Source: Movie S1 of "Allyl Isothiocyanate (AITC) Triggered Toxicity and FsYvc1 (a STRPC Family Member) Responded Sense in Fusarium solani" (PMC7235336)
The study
The authors expose F. solani, a soil-borne plant pathogen, to vapour of AITC, a volatile plant compound considered as a soil fumigant. They examine its effect on the fungus and whether a TRP-type calcium channel gene is involved in the response.

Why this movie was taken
To follow living hyphal tips during exposure. Strain F5 (wild type) was grown for 3 days on potato dextrose agar and filmed by transmitted light on an inverted microscope at 24°C, with no fluorescent marker. Panels side by side are labelled, left to right, 0, 0.3, 0.6, 1.2 and 2.4 ppm AITC; the methods list only 0 to 1.2 µg/mL. A late frame has an extra panel above the 0.6 ppm one. By protocol, hyphae grew 20 min without AITC, AITC was added and the dish covered, and the cover was removed 20 min later (caption: "Remove the cover"). Images were taken every 20 s for about an hour; no clock or scale bar is seen in the frames supplied.

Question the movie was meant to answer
Does AITC vapour change hyphal tip growth or shape, at which concentrations, and what happens after the cover is removed?

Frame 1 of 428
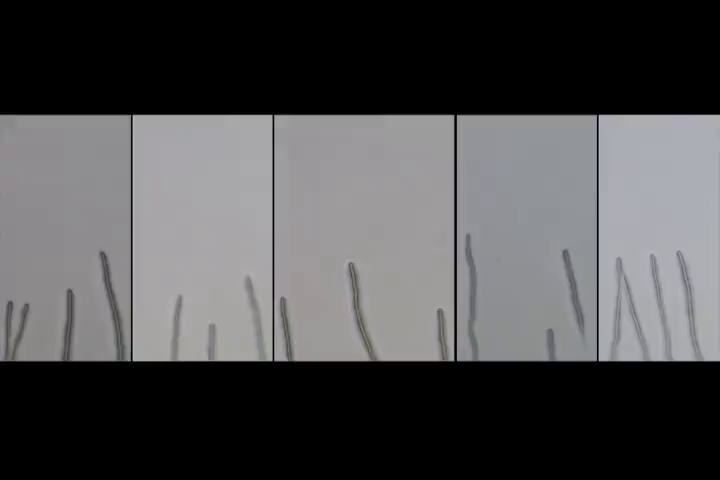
These are the leading hyphae of *F. solani*, walled tubes that lengthen almost only at their tips. In filamentous fungi generally, motors carry secretory vesicles along the cytoskeleton to a cluster behind the apex, the Spitzenkörper. Their fusion supplies membrane and wall-building enzymes, while turgor pushes out the still-soft apical wall, which stiffens along the flanks into a tube of constant width. A calcium gradient at the tip is thought to help steer and pace this secretion. None of that machinery is resolved here, since the contrast comes only from refraction at the wall and cytoplasm.

AITC is an electrophile that attacks protein thiols and opens the TRPA1 channel in animals, so it could plausibly disturb tip calcium, respiration or secretion. The experiment asks at what dose extension or tip shape fails, and whether either recovers once the vapour can escape.

By protocol, no AITC is present yet, and the hyphae in all five panels look healthy: slender, nearly uniform in width, with narrow, unswollen tips pointing the same way into open agar. In the 2.4 ppm panel two hyphae meet near their tips, by crossing or contact. One frame cannot show growth, and the tips start at different positions, so each hypha must serve as its own baseline.

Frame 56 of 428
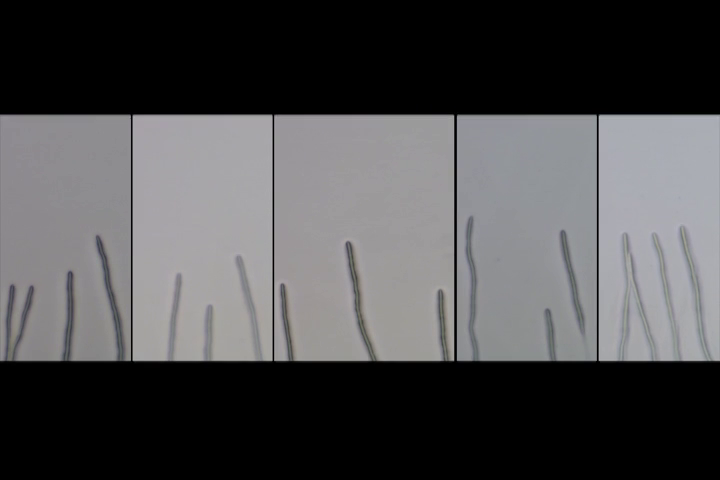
The hyphae are extending steadily by tip growth in every panel, so secretion and turgor are working together at each apex. Tips advance by roughly two to four hyphal widths with no pause or jump, and stay slender with no swelling or branching. The older tube keeps its width and its existing bends while new length appears ahead of it, as expected if wall insertion is confined to the apex.

At one image every 20 s for about an hour, this interval is probably about 8 minutes, still before AITC is added. The similar advance across panels is therefore a baseline, not evidence of tolerance. Slightly greater advance in the 2.4 ppm panel should not be read as a dose effect, since its hyphae also drift sideways together.

There, the two meeting hyphae now run closely alongside or over one another, one tip leading and the other just behind. Both keep advancing, so the encounter has not stopped growth; whether they have fused cannot be told.

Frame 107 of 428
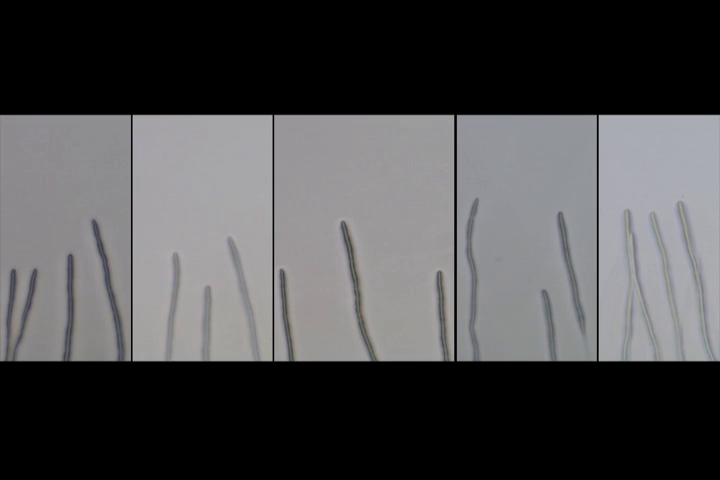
All the hyphae are still extending steadily, so supply of membrane and wall material at each apex is keeping pace with turgor-driven expansion. Every tip gains roughly two to four hyphal widths in small, even steps, much as before, with no swelling, burst or new branch.

In the 1.2 ppm panel the left hypha's tip turns gradually toward its neighbours while the bends behind it stay fixed. This fits a shift in where the apex delivers new wall, probably ordinary meandering, since AITC should not yet be present at an estimated 15 minutes.

In the 2.4 ppm panel, the paired hyphae keep separate tips that advance together, arguing against tip-to-tip fusion, though contact along their sides remains possible. The place where they converge barely moves, so the slightly greater advance in this panel is probably not just drift. It is a pre-exposure difference, and unequal magnification could contribute, so later responses need comparison with each hypha's own rate.

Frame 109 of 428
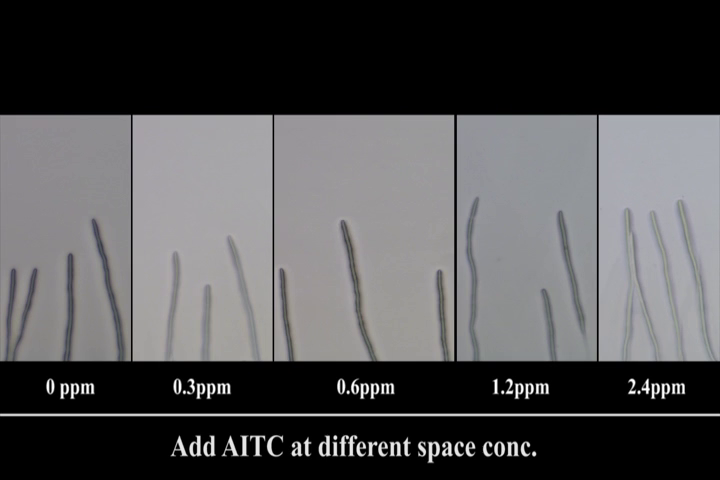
The hyphae have reached the marked start of exposure ("Add AITC at different space conc.") with their growth machinery apparently intact. Tips in all panels stay narrow and at most creep forward, too little over two frames to compare rates, and no apex swells, bursts or bends anew. This is the last baseline or the very first moment of treatment, so it says nothing about tolerance.

The stated doses are for the headspace, not the cytoplasm. AITC must evaporate, spread through the covered space, dissolve into the film around each hypha and cross its wall and membrane. Inside, glutathione and other thiols probably consume some before sensitive proteins are affected, so a response could lag and come sooner at higher doses. The 0 ppm hyphae should reveal any effects of covering alone.

About 45 distinct images have passed, or 15 minutes at one every 20 s, whereas the protocol gives the hyphae 20 minutes before AITC. The caption may therefore precede the real dosing by several minutes, and nothing in the hyphae or the light marks the moment here.

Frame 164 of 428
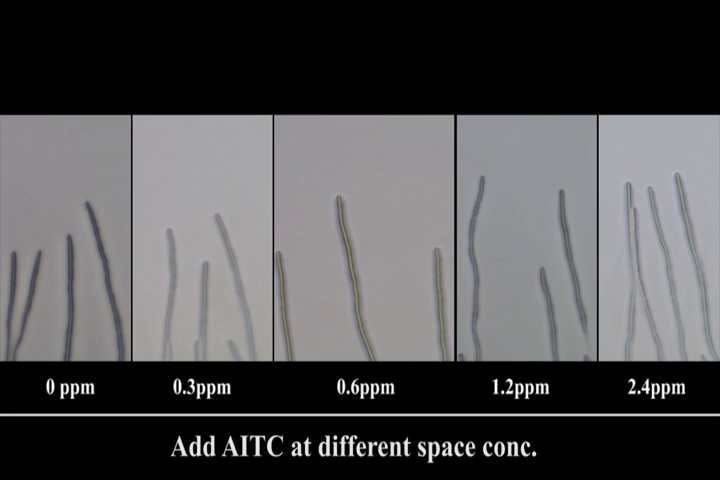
AITC has not visibly disrupted tip growth at any dose about 7 to 8 minutes after the caption. Tips advance roughly two to three and a half hyphal widths and stay narrow without swelling or bursting, so turgor and apical wall delivery still work together. The 0 ppm hyphae advance least and the 2.4 ppm hyphae among the most, but 2.4 ppm already led before exposure, so this is not evidence of stimulation.

Between about frames 142 and 148 the hyphae jump slightly in all four treated panels. That is about 60 images in, or 20 minutes, when the protocol adds AITC and covers the dish. The jump is too abrupt for growth and probably marks handling, so the real exposure may have begun only then, leaving just two or three minutes of vapour. After it, 0.3 and 1.2 ppm tips keep their earlier rates, while 0.6 and 2.4 ppm tips are at most slightly slower. The lack of effect may thus reflect little uptake so far as much as thiol buffering.

In the 2.4 ppm panel the paired tips keep their separate, staggered positions. Further tips emerge from behind in the 0.3, 1.2 and 2.4 ppm panels, probably trailing hyphae growing into view, though branches cannot be excluded. Altered interior contrast, clearest at 0.6 ppm, more likely reflects focus than cytoplasmic damage.

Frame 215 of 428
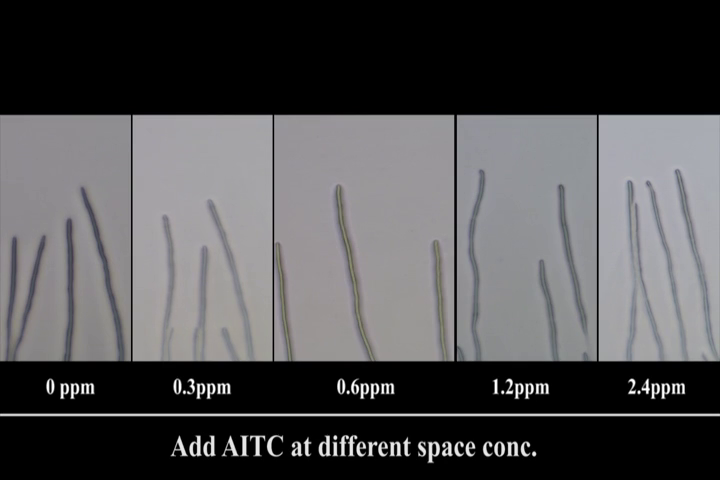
AITC now slows apical extension in order of dose, while the 0 ppm hyphae still add about two widths at their baseline rate, so covering alone is not the cause. The 0.3 ppm tips add nearly two widths, but that is only about three-quarters of their own earlier rate. The 0.6 ppm tips gain about one width, roughly half, and are still slowing at the end. The 1.2 ppm tips gain less than a width and stop by about frame 190; the 2.4 ppm tips nearly stop by about frame 175.

If the jump near frame 145 was the dosing, near-arrest took about 4 minutes at 2.4 ppm and 6 at 1.2 ppm, a short lag that fits vapour uptake. AITC binds fungal thiols, mainly glutathione, and becomes more toxic as that pool is used up (PMC5944135). It also lowers respiration in *Alternaria brassicicola*, though at a high dose (PMC4452805). Lost ATP, disturbed calcium or damaged transport proteins could each stop secretion; the movie cannot separate these.

As it stops, the central 2.4 ppm apex clearly bends to one side, from about frame 176, while its neighbours stay nearly straight. This suggests its secretory focus moved off centre before secretion ended. No tip bursts or balloons, arguing against gross turgor loss. Whether the arrest is reversible awaits uncovering.

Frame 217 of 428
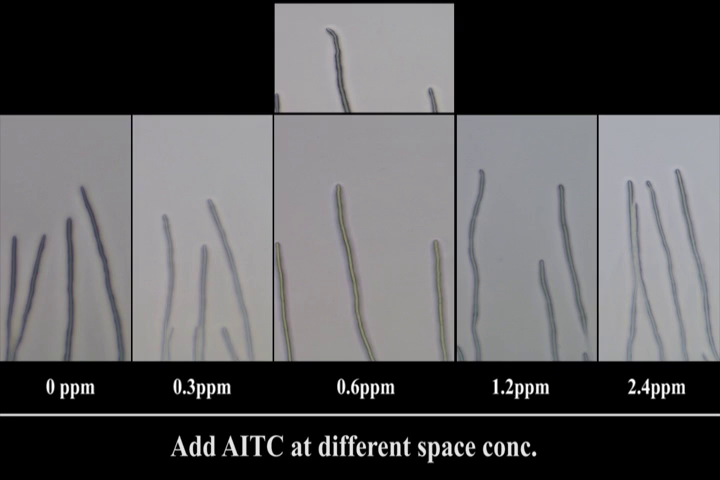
Apical extension is too slow to resolve over these two frames, and the hyphae in the five original panels keep their tip positions and shapes, so the dose-dependent slowing is unchanged.

The new evidence is the added view above 0.6 ppm. It probably shows the same three hyphae, because their spacing and staggered tips match the panel below, but at another moment, most likely later. There the central hypha's narrow end bends sharply to one side, while the panel below still shows it almost straight. A bend that abrupt cannot have grown between these frames, so its onset cannot be timed.

If the match is right, this apex has kept extending but has redirected wall delivery off axis. A displaced Spitzenkörper or distorted tip calcium gradient could do this; uneven wall softening is another possibility. The neighbouring tip stays comparatively straight, so the effect is not uniform. Such a turn would suggest polarity can be disturbed at 0.6 ppm without complete arrest, but one hypha cannot establish that AITC caused it.

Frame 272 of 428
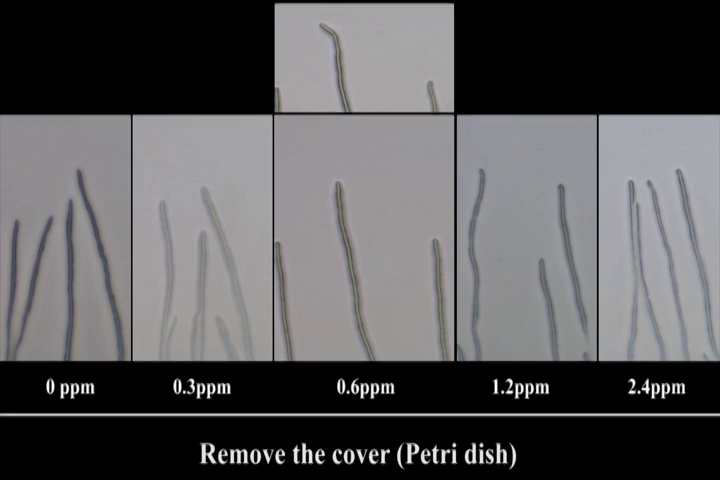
Apical growth is inhibited in a graded way, with no recovery about 5 minutes after the uncovering caption. The 0 ppm hyphae add a little over two widths at close to baseline rate. The 0.3 ppm hyphae add somewhat less than two, only about 60% of their own early rate, so even this dose slows the apex. In the main 0.6 ppm panel the tips gain half a width or less and almost stop, and at 1.2 and 2.4 ppm they show no clear advance. One 1.2 ppm tip now ends in a small sideways beak, a milder version of the bend already seen at 2.4 ppm. The stalled tubes keep their width and do not burst, so they have not visibly lost their contents, though viability is unknown.

The light and the hyphae show no sign of a lid being lifted when the caption changes, about 32 minutes in, and the protocol would uncover only at 40. The dish may therefore still be closed, which would explain the continued slowing. If vapour is escaping, dissolved AITC may still be leaving the cells, or depleted glutathione may need restoring first.

In the added view, the bent tip lengthens by about one width into a fairly straight oblique limb, and both neighbours advance. This shows real growth along a new axis, with polarity apparently stable again. Because the panel below barely grows, the view is running on separate timing or shows another field; it could record recovery, but its exposure stage is unstated.

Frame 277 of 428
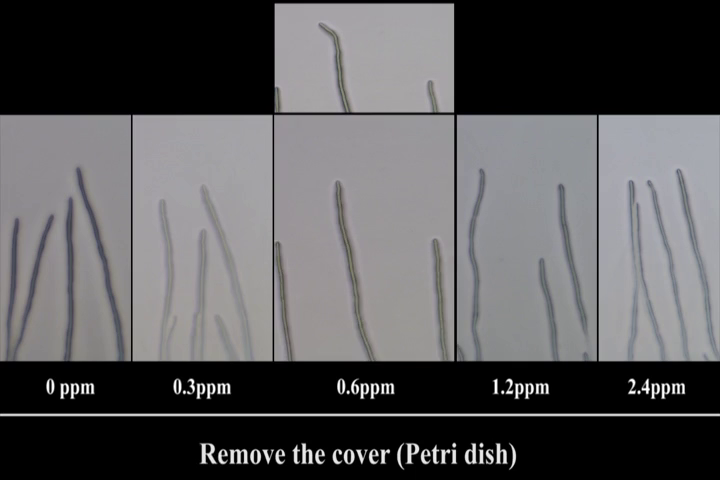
The split between growing and arrested tips holds, with no sign yet of restart at the higher doses. The 0 and 0.3 ppm apices creep forward by a small fraction of a hyphal width, in line with their earlier pace for an interval of probably less than a minute. The 0.6, 1.2 and 2.4 ppm tips stay where they were. At such a short interval, very slow growth there would go unseen, so this does not show that the arrest is permanent.

The arrested apices remain narrow and closed rather than ballooning, so expansion and wall delivery have probably stopped together. In filamentous fungi generally, an apical wall that is no longer renewed goes on cross-linking and stiffens. If that is happening here, clearing AITC may not be enough, and the cell would also need to rebuild a secretory focus and soften its tip again.

In the added view, the bent tip shows no resolvable advance.

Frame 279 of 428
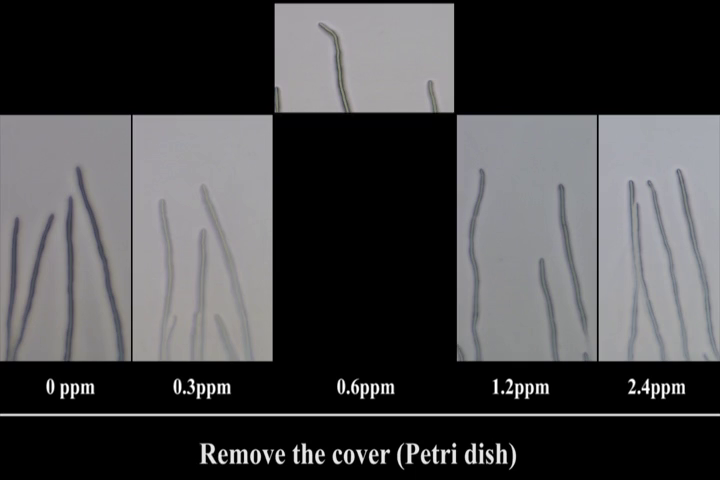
The hyphae do not visibly change over these two frames, well under a minute. At 0 and 0.3 ppm the tips advance too little to measure, and at 1.2 and 2.4 ppm they stay arrested, narrow and closed. The 0.6 ppm hyphae cannot be followed here, because their main panel goes blank. That is a gap in the footage and not lysis or dieback, since the tips were intact and stalled when last seen.

The added view continues through the gap, so it is separate footage and not a copy of the panel below. Its bent apex keeps the oblique limb and does not visibly extend. Its timing remains unstated: if it was recorded later, these apices restarted secretion and one adopted a new axis, so their arrest would be reversible; if it was recorded earlier, it says nothing about recovery.

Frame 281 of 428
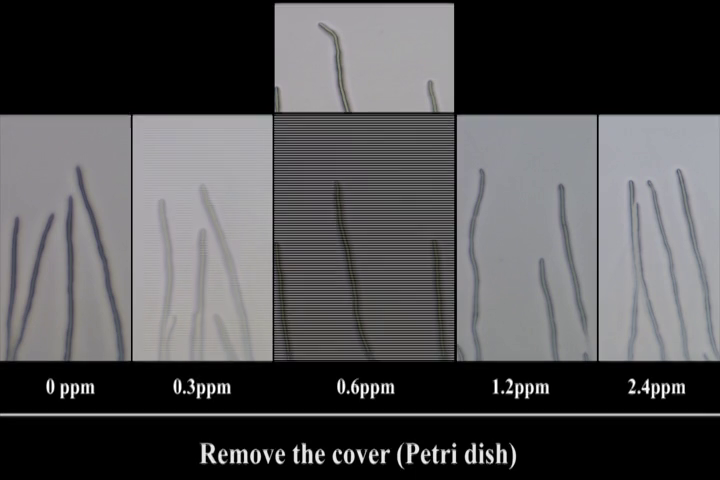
The growing and arrested hyphae keep their states over this very short interval. The 0 and 0.3 ppm tips gain too little to measure, and the 1.2 and 2.4 ppm tips stay stalled, narrow and closed. The paler look at 0.3 ppm is not loss of cytoplasm, because the empty agar around the hyphae brightens too.

The 0.6 ppm hyphae reappear in the main panel behind a striped video artifact. All three tubes are continuous and of even width, with closed tips in the same places, giving no sign of bursting or collapse during the gap. The central apex remains nearly straight, while its apparent counterpart in the added view is sharply bent. The two views therefore cannot show the same hypha at one moment. Recovery of secretion along a new axis is possible, but the order of the two views is not established here.

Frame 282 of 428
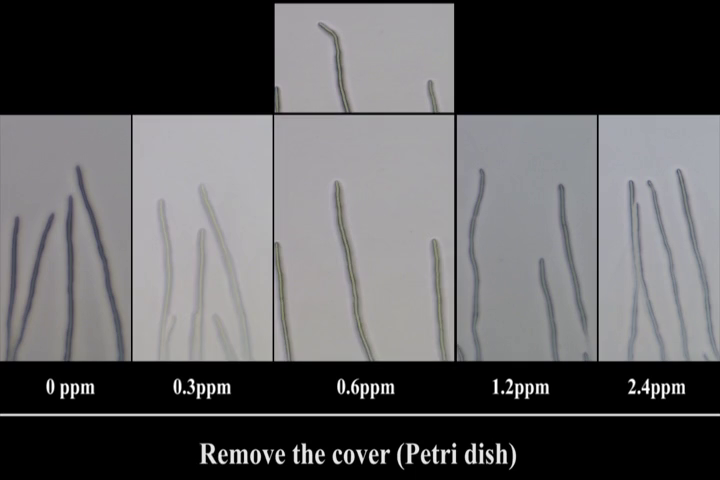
The hyphae do not measurably change over this single frame step, so the split between growing and arrested tips stands. The interval is too short to show extension at 0 or 0.3 ppm, or to reveal a slow restart at the higher doses.

At 0.6 ppm the stalled hyphae are now seen without the stripes. Their walls run smoothly to closed, rounded tips, with even width and no gap, leak or swelling. This supports an apex that has stopped expanding while the tube stays sealed, rather than one that has burst, although an intact outline does not prove the cell is alive or its cytoplasm normal. The central tip is still nearly straight, unlike its bent counterpart in the added view.

The light through the 0.3 and 0.6 ppm dishes has stepped up, hyphae and empty agar alike. At about 39 minutes by image count, close to the protocol's 40, this is probably the lid being lifted, several minutes after the caption. If so, AITC has only now begun to leave these cells, and their earlier stall is a response under vapour and not a failure to recover.

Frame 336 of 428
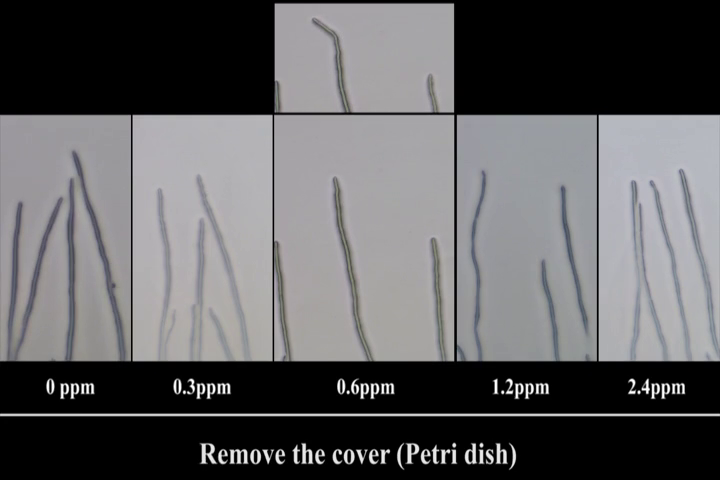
The 0.6 ppm hyphae begin to restart, while tip growth stays off at 1.2 and 2.4 ppm. The light rises in the remaining panels too by about frame 287, including 0 ppm, which fits lids coming off; this frame is then about 7 minutes after uncovering, or 14 after the caption. At 0.6 ppm the central tip gains just under half a width, and its neighbours stay still until about frame 320, then creep. By the end all move at up to about a third of their own baseline. The new end of the central hypha is narrower than the tube behind it, so its apex is rebuilding a smaller growth zone, probably with less secretion. Its added-view counterpart gains about a width, straight along its oblique limb.

The 0 ppm hyphae add about two widths and the 0.3 ppm hyphae about one and a half, still near half their early rate. Arrested 1.2 and 2.4 ppm tips do not move, which could mean lasting protein modification, a lost secretory focus or death. The 1.2 ppm tubes look thinner and darker, but in steps that come with contrast changes, so focus is likelier than shrinkage.

From about frame 318 a small bump appears on the flank of the rightmost 0 ppm hypha, well behind its tip. It may be a branch initial, where secretion has established a second growth site, but debris is not excluded.

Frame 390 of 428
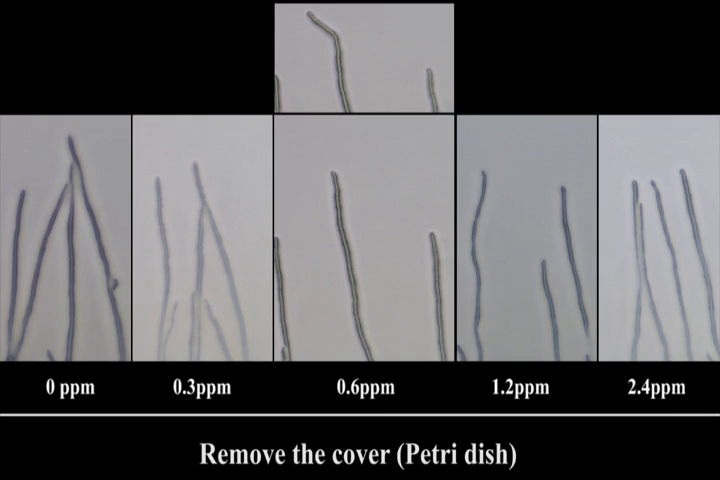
Apical secretion is now clearly restarted at 0.6 ppm, while 1.2 and 2.4 ppm stay arrested. Over about 7 to 8 minutes all three main 0.6 ppm tips gain most of a hyphal width, several times more than before for the outer two, yet only about 30% of their own baseline rate. The regrown tube is about 15% narrower than the older part. Toward the end the central tip starts to lean to one side. This fits AITC clearing and thiols being restored, with a weaker and less well centred supply of wall material; mutants of *A. brassicicola* show that an oxidative stress response is needed to regrow under isothiocyanates (PMC4452805). In the added view the oblique limb also lengthens by about a width and its end begins to curve back toward the original direction.

The 1.2 and 2.4 ppm tips do not move, so their damage is longer-lasting or lethal. The 0 and 0.3 ppm hyphae add roughly one and a half to two widths. Converging tips there meet or overlap neighbouring hyphae; fusion cannot be told from crossing.

The flank bump on the 0 ppm hypha enlarges progressively into a rounded outgrowth with a clear centre, making a branch initial much likelier than debris. Its parent tip keeps extending, so this hypha probably supports two secretory sites at once, with new wall locally softened and pushed out by turgor.

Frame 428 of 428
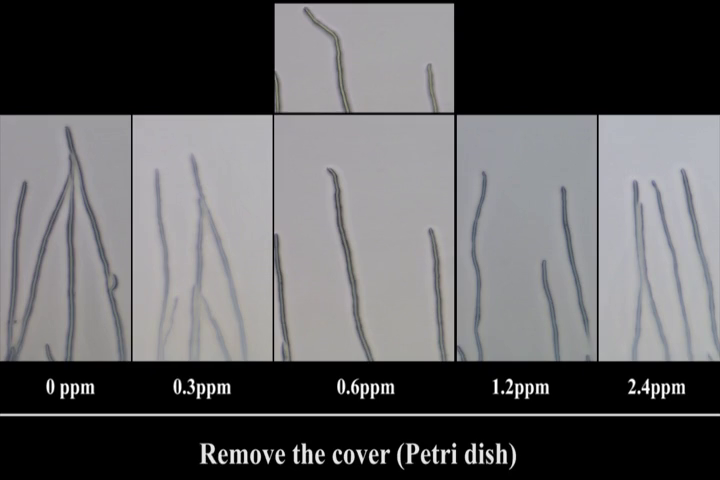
The central 0.6 ppm hypha is resuming growth along a new axis. Its leaning tip turns progressively into a short sideways hook, while its neighbours advance straight by nearly half a width, again at about 30% of baseline. The added view opens with this same hook, the same bends in the older tube and the same neighbour positions, so it almost certainly continues this recording from here. At the same image rate it adds roughly another half hour, in which the limb keeps lengthening, so the restart is sustained. The apex probably rebuilt its secretory focus off-centre, or expanded where its stalled wall was weakest; one hypha cannot show that AITC caused the turn.

At 0 and 0.3 ppm the tips add about one width. The 0 ppm hyphae now run at roughly three-quarters of their early rate, and the 0.3 ppm hyphae at little more than half of theirs. The 0 ppm outgrowth enlarges slightly but stays rounded, so a mature branch is not yet established. The 1.2 and 2.4 ppm tips remain arrested, narrow and closed. Growth inhibition is therefore partly reversible at 0.6 ppm, with no visible recovery above it; a longer recording or viability test would distinguish lasting arrest from death.

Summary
*F. solani* hyphae lengthen at their tips, where turgor pushes out soft wall while secretion renews it; none of that machinery is resolved here. Tips in every panel advanced steadily at first. The AITC caption appears at frame 109, about 15 minutes in by image count, but a jolt in all four treated panels near frame 145, at 20 minutes, is the likelier dosing. Growth was then lost in order of dose: near-arrest by about frame 175 at 2.4 ppm, 190 at 1.2 ppm and 230 at 0.6 ppm, a short lag that fits vapour uptake and depletion of protective thiols. The 0.3 ppm tips slowed to a little over half their early rate; 0 ppm tips kept theirs, slipping to about three-quarters late on. The uncovering caption comes at frame 233, but the light rises in every panel at frames 281–287, about 39 minutes, probably the real lid removal. From about frame 320 all 0.6 ppm tips were growing again, at about 30% of baseline, and the central one turned sideways. The added view, which almost certainly continues that recording, shows its limb lengthening for about another half hour. The 1.2 and 2.4 ppm tips stayed arrested, narrow and closed to the end.

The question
AITC vapour slows tip growth with dose: partly at 0.3 ppm, almost to a stop at 0.6 ppm, and to arrest at 1.2 and 2.4 ppm, sooner at the higher dose (frames 164, 215, 272). Arrested tips do not swell or burst, but one 2.4 ppm apex clearly bends as it stops, and one 1.2 ppm tip ends in a small beak. After uncovering, 0.6 ppm hyphae resume slowly and with a narrower tube, one along a new axis (frames 336, 390, 428 and the added view). The 0.3 ppm hyphae do not regain their early rate, and 1.2 and 2.4 ppm hyphae do not recover.

The movie answers growth inhibition clearly but shape and recovery only partly. Each dose has a few hyphae, captions and protocol times disagree by minutes, and arrest is not distinguished from death. It does not test the TRP channel.

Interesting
First, the growth axis slips at both ends of the arrest: a 2.4 ppm apex bends while stopping, and a 0.6 ppm apex restarts off axis, narrower than before. A weakened secretory focus may lose its central position, or a stalled wall may yield where weakest. The turns are clear, but the cause is uncertain in so few hyphae. Filming many with FM4-64 and a calcium reporter, in wild type and TRP mutant, would test this.

Second, apices stop without ballooning or bursting, suggesting that expansion and wall delivery fail together. The outline is clear, the mechanism a guess. Imaging vesicle and ATP reporters, with plasmolysis and a viability stain, would separate halted secretion, energy loss, turgor loss and death; adding glutathione would test thiol attack.

Third, a rounded outgrowth enlarges on an untreated hypha's flank (from about frame 318) while its parent tip extends. It is probably a branch initial, with moderate confidence, because it never becomes tubular; a spore-forming structure is possible. Longer filming with wall and nuclear stains would decide, and counting such sites by dose would show whether AITC suppresses them.

